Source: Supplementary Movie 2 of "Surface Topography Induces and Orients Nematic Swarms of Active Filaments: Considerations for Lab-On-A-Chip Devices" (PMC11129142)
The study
The authors etch shallow trenches (about 200 nm deep) into glass coverslips, coat them with heavy meromyosin motors, and film actin filaments gliding on them after ATP is added, to test how surface topography affects the collective motion of dense filaments. This is a cell-free assay with proteins purified from rabbit skeletal muscle.

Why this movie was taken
It belongs to a series in which trench spacing H was varied from 5 to 40 µm at fixed filament density and ATP concentration (0.1 mM in the matching figure). Here H = 5 µm, with straight parallel trenches. Green is a display colour for actin filaments labelled with Alexa Fluor Plus 647 phalloidin; the trenches themselves are not labelled. Single panel, 100× objective. Scale bar 20 µm. The printed clock runs from 00:00 to 00:20; its units are not stated.

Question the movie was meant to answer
How are dense gliding actin filaments distributed and oriented on trenches of this spacing, and does this change over time?

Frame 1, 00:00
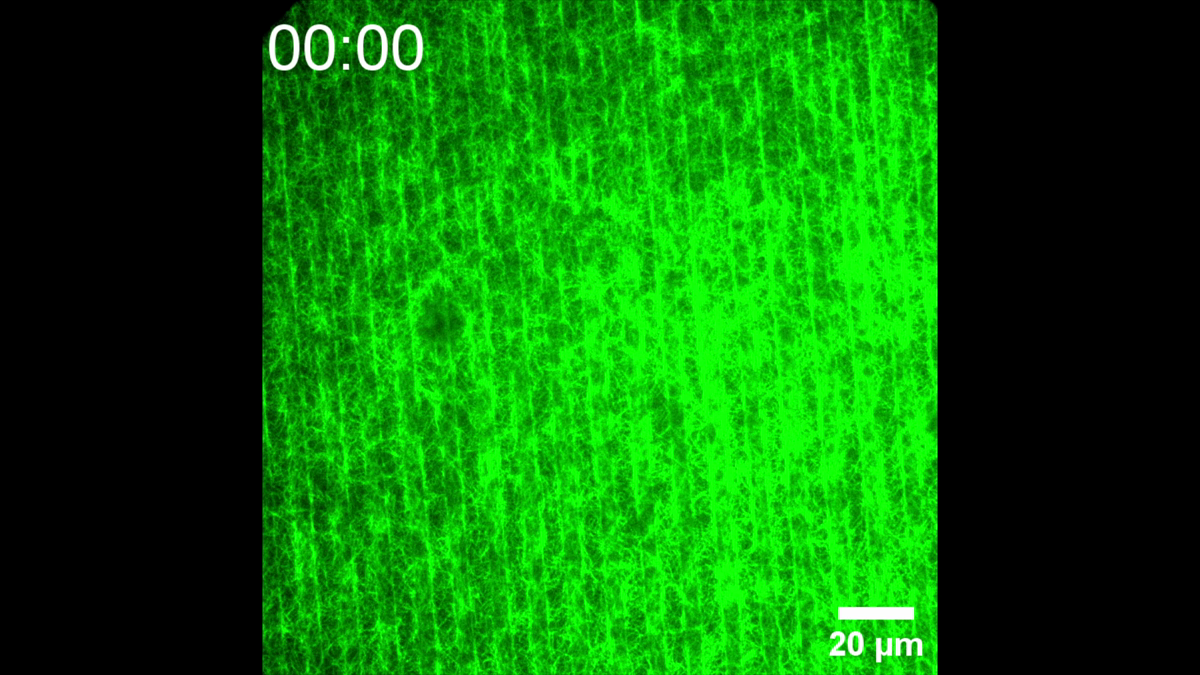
This is a stripped-down motor system: purified actin filaments lie on glass coated with heavy meromyosin, the two-headed, motor-bearing fragment of muscle myosin II. With ATP, each head binds actin, makes its power stroke and lets go. Because the motors are anchored and pull toward the filament's barbed end, the filament glides with its pointed end leading. In other dense gliding assays, filaments that collide can turn into alignment and form moving streams (PMC5489493). Here trenches only about 200 nm deep, far shallower than a filament is long, test whether a small step in the surface can steer that crowd. A filament must bend to cross a trench wall, so running along it may be easier.

At clock 00:00 the actin is dense and only partly ordered. Between the trench-aligned streaks, filaments form a tangled mesh of short, curved segments pointing many ways. The streaks are narrow, broken and parallel, on average 5.1 µm apart, but the gaps alternate between about 4.7 and 5.4 µm, and the narrower strips hold roughly 5% more actin. That alternation fits the two edges of each trench with floor and ridge between them, so the streaks probably mark trench edges, where actin is already enriched. Which strips are floors cannot be told. One still cannot say whether gliding has begun or filaments simply settled there. The brighter side may hold more actin, but uneven illumination and saturation prevent a density comparison.

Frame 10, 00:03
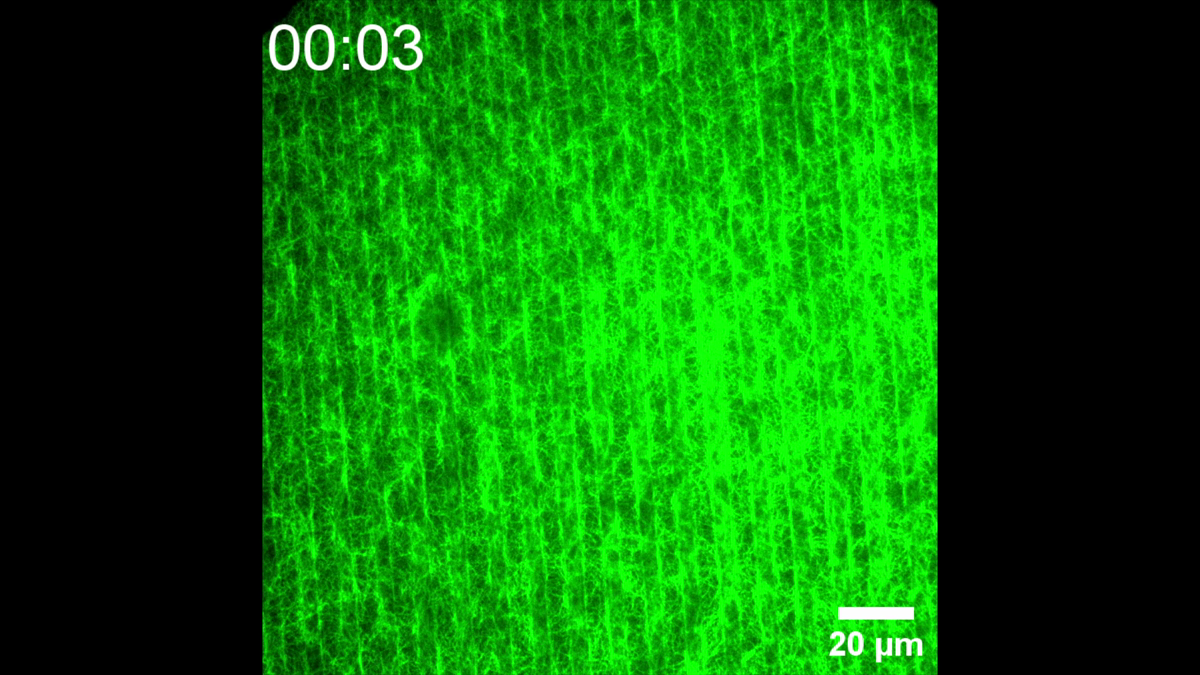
The actin is rearranging within a pattern that itself stays in place, so motors are probably driving filaments through the trench-aligned streaks rather than leaving them where they settled. Filament-rich segments along many streaks fade, reappear or shift, and the mesh between them is redrawn about as fast, while the streaks keep the same direction and spacing. That supports the earlier reading that the streaks mark fixed trench edges: a fixed feature can keep collecting filaments as its occupants change. Order has not clearly increased, since curved, crossing filaments still fill the gaps.

A round, actin-poor patch about 12 µm across stays put, so it is probably a surface defect or a spot with few working motors. Actin along part of its rim gathers into a denser arc, perhaps because filaments bend around the patch or stall there. Individual filaments cannot be followed in this crowd, and over this short interval neither polarity nor net flow can be read.

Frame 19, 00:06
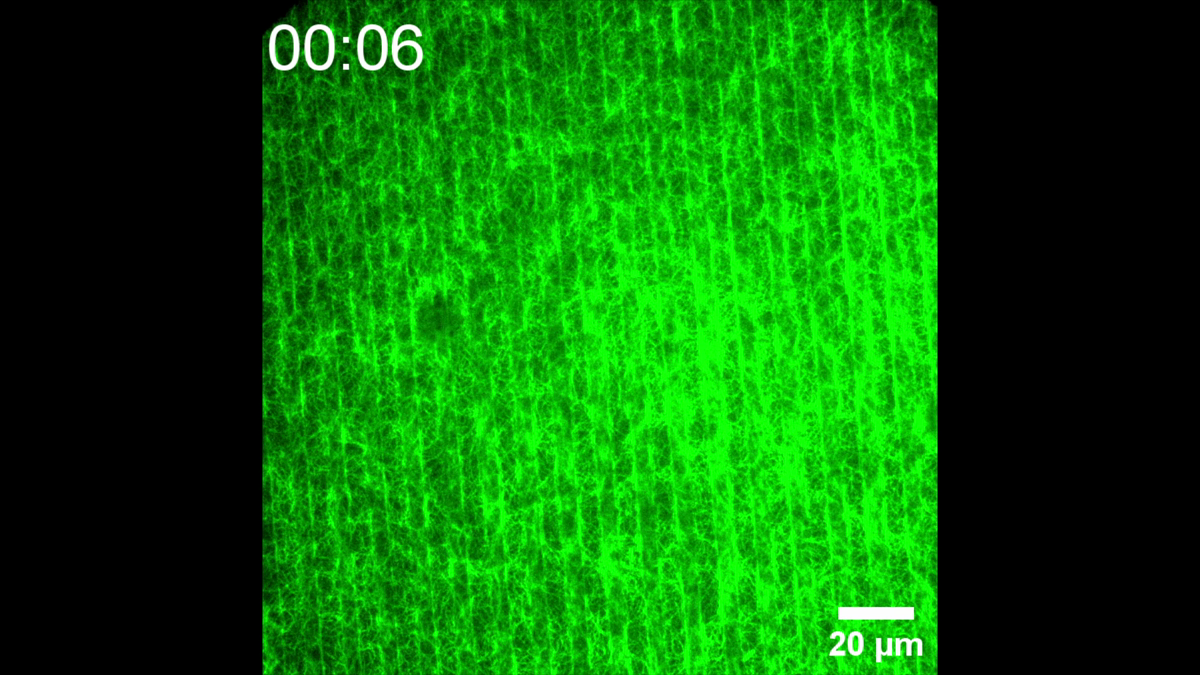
The filaments keep redistributing along the trench edges without becoming more ordered, which suggests that trench guidance is partial: filaments probably run along an edge for a while, then cross or leave it. Below the actin-poor patch, a curved bundle that hooks into one streak is still recognisable at clock 00:04 but has gone by 00:06, while straight actin remains along that line. A neighbouring streak breaks into shorter pieces, and another strengthens one line over. Loss in one place and gain in another looks more like turnover than steady accumulation. With edges only about 5 µm apart, a filament leaving one can soon meet the next, which may help keep the mesh between them tangled.

The dense arc beside the patch loosens, falling from about 27% to 14% above its surroundings, while other parts of the rim gain actin, so the rim as a whole stays about 7% enriched. That weakens the idea of filaments stalling lastingly at one spot; they probably skirt the patch by changing routes. The core of the patch does not fill, remaining nearly 30% dimmer than the actin around it.

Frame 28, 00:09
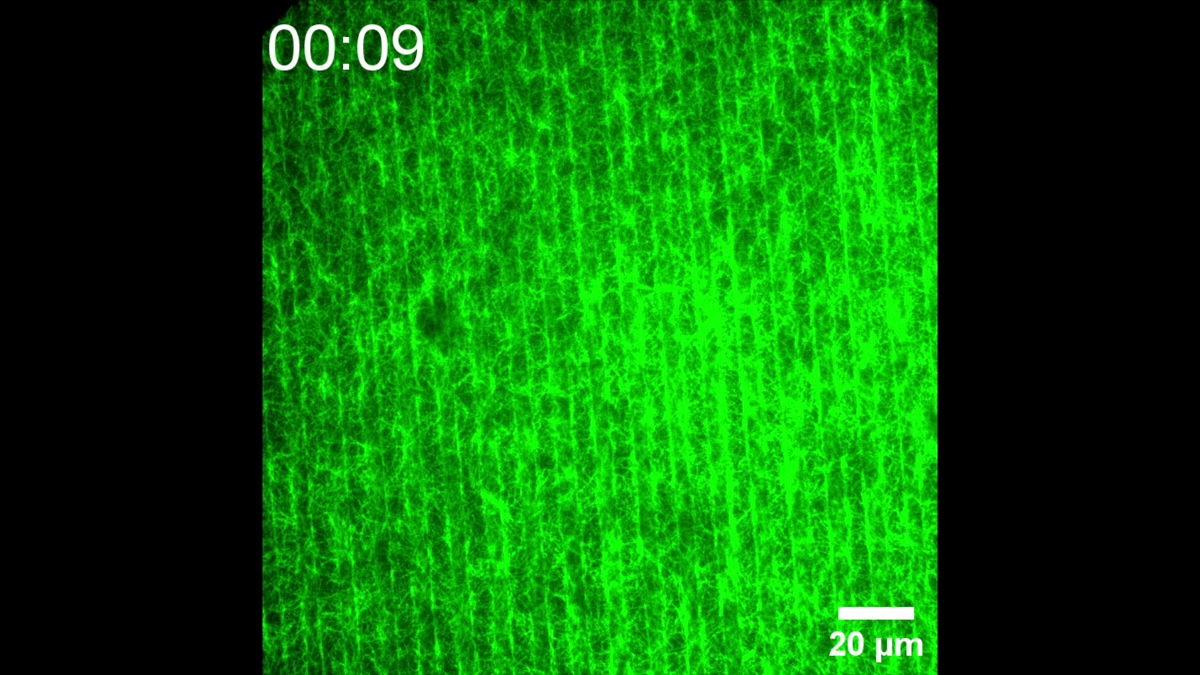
The crowd is still exchanging filaments along fixed trench edges, and one local cluster now shows how edges and mesh may connect. Below and to one side of the actin-poor patch, a loose, actin-rich tangle on a streak tightens by clock 00:08 into a slanting bundle that bends into the trench line, and it is still there at 00:09. Filaments there are probably colliding, aligning and turning onto or off the edge; with polarity hidden, the direction is unknown. Opposing filaments caught in a brief jam would look similar.

Elsewhere, long streaks lose some stretches and gain others, while curved filaments keep filling the roughly 5 µm gaps. Trench guidance therefore still looks partial, with no clear rise in overall order.

The core of the patch stays actin-poor, though around 00:08 filaments blur part of its margin. That supports a persistent local defect, perhaps with few working motors, whose rim passing filaments overlap only briefly.

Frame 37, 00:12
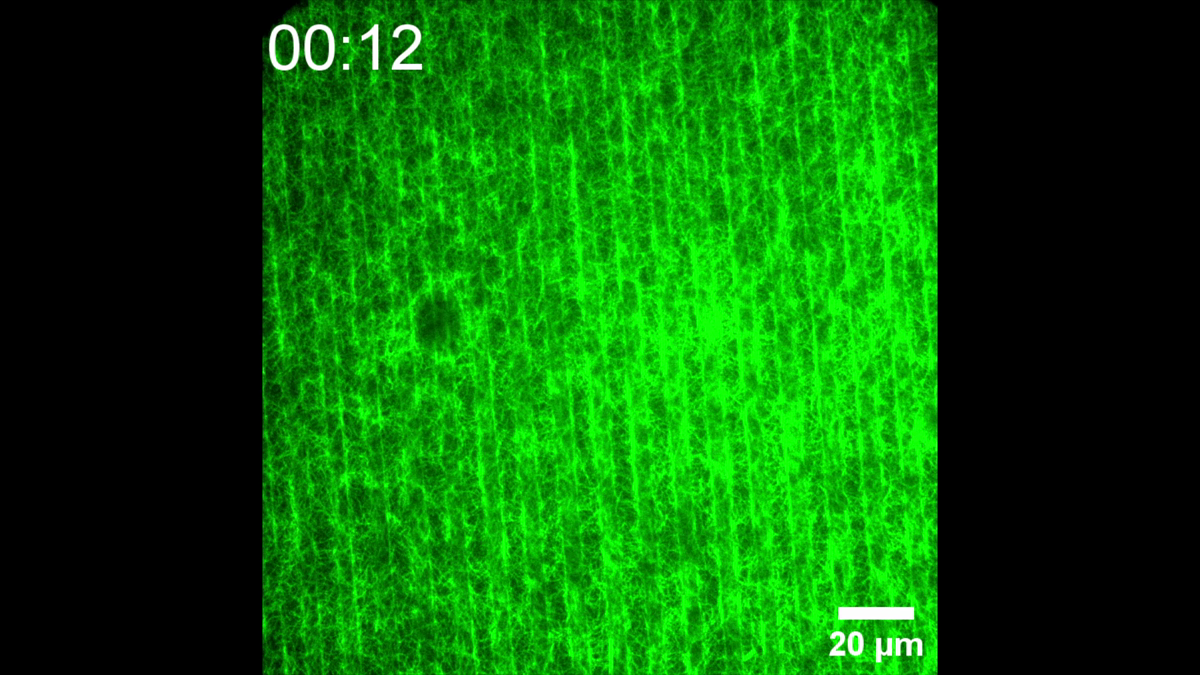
One stretch of trench edge is holding actin longer than the filaments that crossed onto it. The slanting part of the bundle below the actin-poor patch has dispersed by clock 00:10, yet the straight part along the edge stays about nine-tenths occupied through 00:12. The slanting filaments may have run onto the edge or scattered into the mesh. Either way, a lasting jam is now unlikely, though a brief one is still possible. This steadiness is local: across the field, the actin pattern on edges turns over as fast as the mesh between them. Beside it, actin on the neighbouring edge joins into a longer, nearly continuous streak by 00:12, probably as gliding filaments line up along the same edge.

A compact tangle a few lines away appears by 00:10, persists at 00:11 and has loosened by 00:12, so off-line clusters also seem short-lived. Some streaks elsewhere lengthen, but others break and curved filaments still fill the gaps, so alignment has gained only locally.

The patch is now cleared across a rounder area, its core about 40% dimmer than its surroundings, with a denser rim. That fits a fixed defect whose margin filaments repeatedly crowd and leave.

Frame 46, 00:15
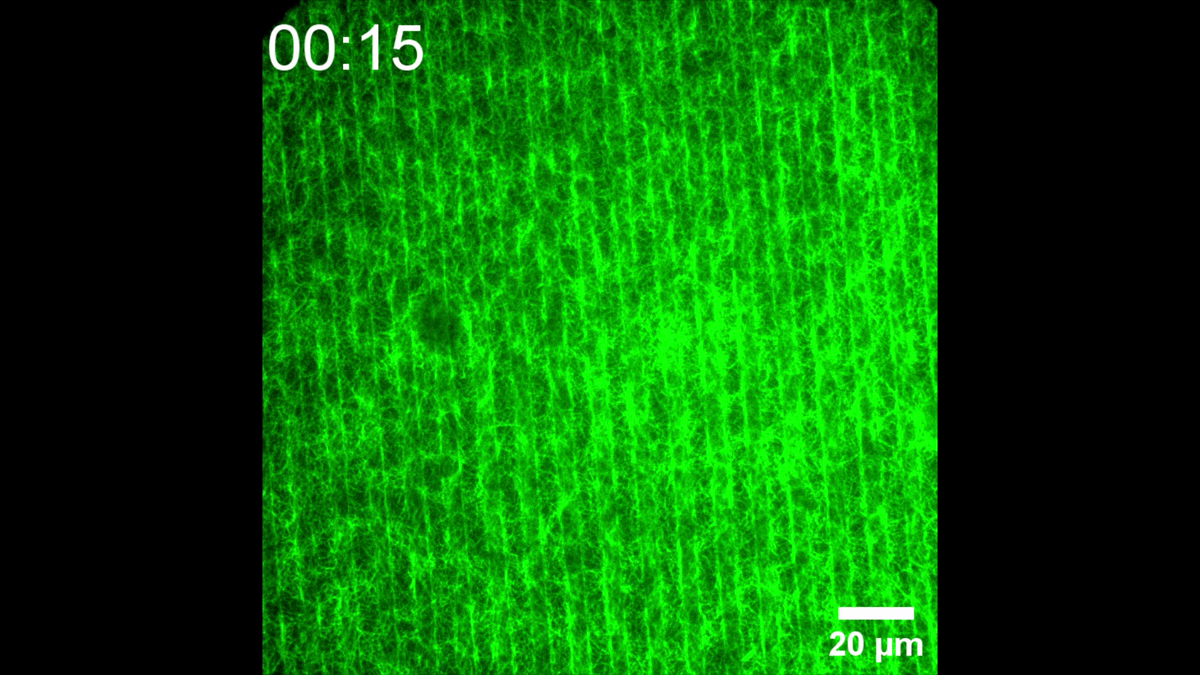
The long streak that had just assembled below the actin-poor patch is losing filaments, so even a well-filled edge probably holds its occupants only briefly while staying a preferred path. It is still nearly continuous at 00:13, about 85% occupied, but by 00:15 only about 60% remains, in short pieces, one bending off the line. The edge next to it, which the earlier slanting bundle had joined, stays about four-fifths filled, so neighbouring edges turn over out of step. A long streak higher up also breaks into segments, with a small loop beside it, while other lines gain short stretches. A slanting, branched bundle has gathered between lines by 00:15, suggesting that collisions also align filaments off the trench direction. Trench alignment averaged over the field rises slightly, but only to the level already reached at 00:04.

Actin spreads back over part of the patch. A fainter actin-poor area below it gains a curved rim from 00:13 onward. Filaments may be bending around a second weak spot, or simply curling through a sparse region. Farther below, an actin-poor lane begins to open by 00:15, slanting across several trench edges.

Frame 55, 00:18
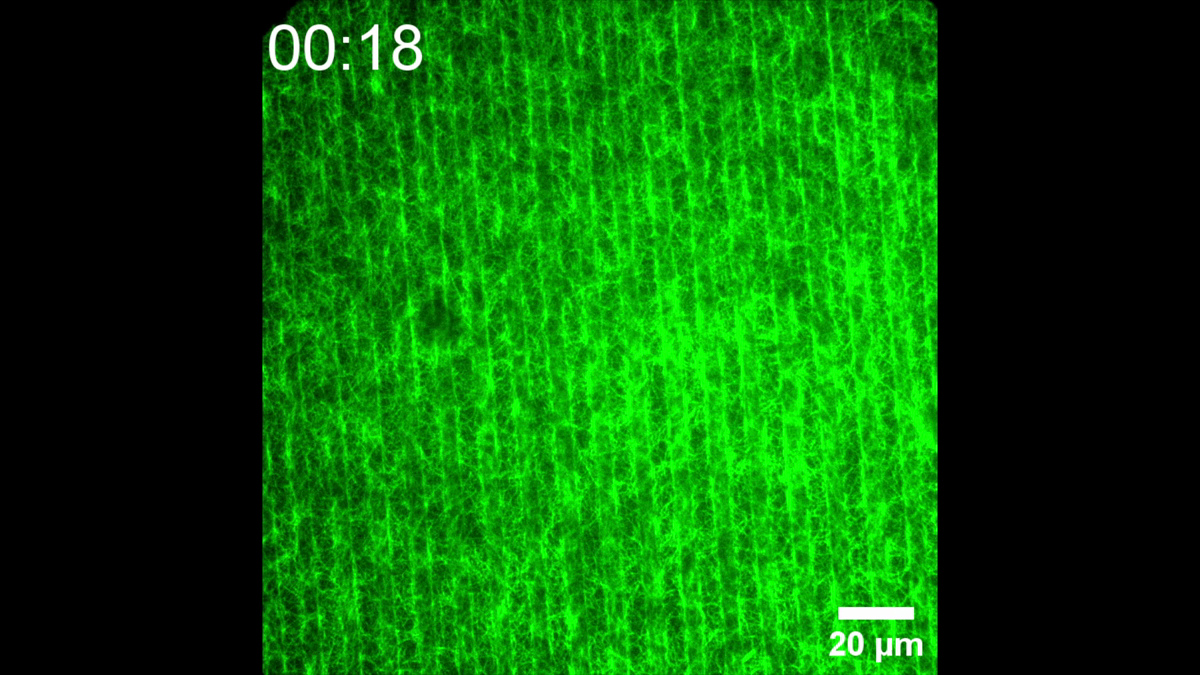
Above the actin-poor patch, filaments have shifted from tangles toward the trench edges, so guidance gains ground there, at least for now. Short streaks and small loops give way by 00:17 to longer, straighter streaks, which persist at 00:18. One faint line above the patch refills and now reaches its upper margin. Probably, gliding filaments that meet an edge at a shallow angle turn along it, and neighbours then align with them. Below the patch there is no such gain: the stretch of edge that the earlier slanting bundle had joined, well filled until 00:17, is only half occupied at 00:18. Order across the whole field remains partial.

The largest change is an actin-poor lane below the patch, about 40 µm long, which slants across some seven trench edges. At 00:16–00:17 it holds about a fifth less signal than the local average, with denser actin along its lower side, and by 00:18 it is refilling. Because it comes and goes, it is probably a gap left by the moving crowd rather than a bare strip of surface, and it shows that density can vary collectively across trenches.

The slanting bundle between lines is still visible at 00:17 but has dispersed by 00:18. The curved rim below the patch is gone too, making a second weak spot less likely. The original patch persists, its margins partly overrun.

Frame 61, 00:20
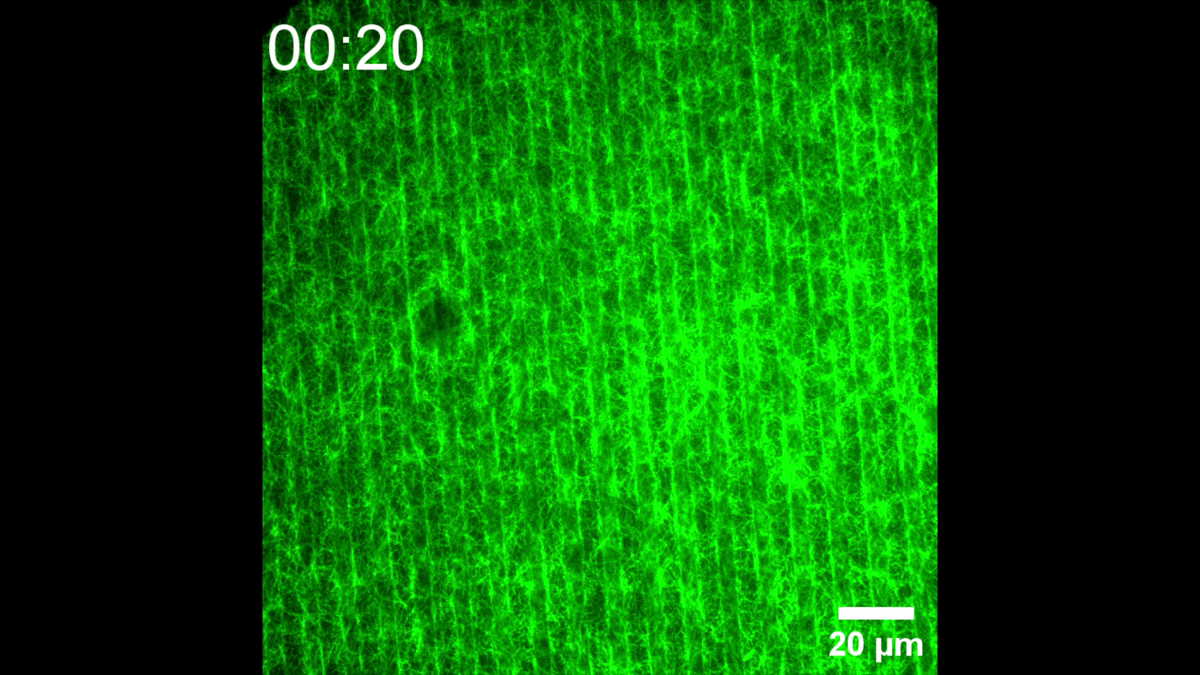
The filaments end the movie much as they began, in a turning-over mixture of trench-aligned streaks and curved mesh, so the motors keep them moving without driving the whole crowd into order. Guidance again shifts locally: the line that had refilled to the upper margin of the actin-poor patch is lost by 00:20, and curved actin arches over that margin instead. Meanwhile the line along one flank becomes longer and more continuous from 00:19, and another beyond the opposite flank strengthens. The gain above the patch at 00:18 was therefore temporary. The actin-poor lane below has filled again, as expected of a passing density gap. Nearby, a slanting bundle meets a trench line, while fine filaments still cross the gaps.

The patch is clear and round once more, consistent with a fixed defect that filaments repeatedly skirt or overrun. Over the whole movie, actin features on the edges tend to reappear about 7.7 µm farther along three clock units later, toward the trench end above the patch. Part of the crowd therefore probably glides along edges at about 2.6 µm per clock unit. Return movement is not clear above chance, so the polarity of each streak remains unresolved. At 5 µm spacing, the trenches probably bias filament paths persistently but hold each filament only briefly.

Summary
Surface-bound heavy meromyosin heads use ATP to pull on actin, so filaments glide, collide and sometimes align. Filaments meeting a shallow trench wall probably turn along it, because crossing it requires bending. At clock 00:00 actin already forms broken parallel streaks about 5.1 µm apart, probably the trench edges, within a tangled mesh. Streak segments then fade and reappear while their position and direction stay fixed, as expected if gliding filaments turn over on a permanent guide. The pattern on edges changes as fast as the mesh between them. A slanting bundle joins one edge at 00:08–00:09 and disperses by 00:10. That stretch of edge stays well filled until 00:17 and thins at 00:18, while the edge beside it fills by 00:12 and breaks up by 00:15. At 00:15–00:18 an actin-poor lane about 40 µm long opens across several trenches, and it has closed by 00:20. Around 00:18 filaments above the actin-poor patch become more trench-aligned, but this is lost by 00:20. Part of the edge actin appears to move toward one end of the trenches at about 2.6 µm per clock unit. If the clock counts seconds, as its minutes-and-seconds format in another movie of the study suggests, this is a plausible gliding speed; 5.5 µm/s was measured for heavy meromyosin at saturating ATP (PMC4995457). Individual filaments and streak polarity could not be resolved.

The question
The movie largely answers it. Dense actin covers the whole surface and is enriched in narrow lines parallel to the trenches. The gaps between lines alternate between about 4.7 and 5.4 µm and hold slightly different amounts of actin, which fits trench edges separated by floors and ridges. On an orientation scale where 0 is no preference and 1 is fully parallel to the trenches, actin on the edges scores about 0.55 and the mesh between only about 0.15. Alternate strips differ by about 5%, so no broad bands form. In the study's banded movie, with edges about 20 µm apart, strips are filled with aligned actin roughly 2.4 times brighter than the gaps; at about 40 µm, only lines along the edges and a mesh remain. Over time the occupied stretches change but the direction does not, and overall order shows no rise once image saturation is allowed for. Which strips are floors, and how a flat surface would look, remain open. The signal fades smoothly by about 15% across the field, so the shrinking bright region is probably mostly bleaching seen through a saturated display, although some loss of actin cannot be excluded.

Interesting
1. A round actin-poor patch about 12 µm across persists from 00:00 to 00:20, with a rim that stays enriched while the dense part of the rim moves around. It may lack working motors. Persistence is certain, the cause is not; fluorescent motor labelling and surface height mapping would test it.

2. Actin turns over as fast on edges as between them, yet the edges keep their enrichment. Edges may therefore keep recruiting and realigning passing filaments rather than trapping them. I am moderately sure; sparse labelling of filaments in a dense crowd would give dwell times on and off edges.

3. The slanting actin-poor lane, about a fifth below the local average with denser actin along one side, crosses some seven edges and lasts only a few clock units. The crowd may form short-lived density swings that ignore trenches this closely spaced. The lane is clear, but it is a single case; longer recordings at several filament densities would show whether such lanes recur or travel.

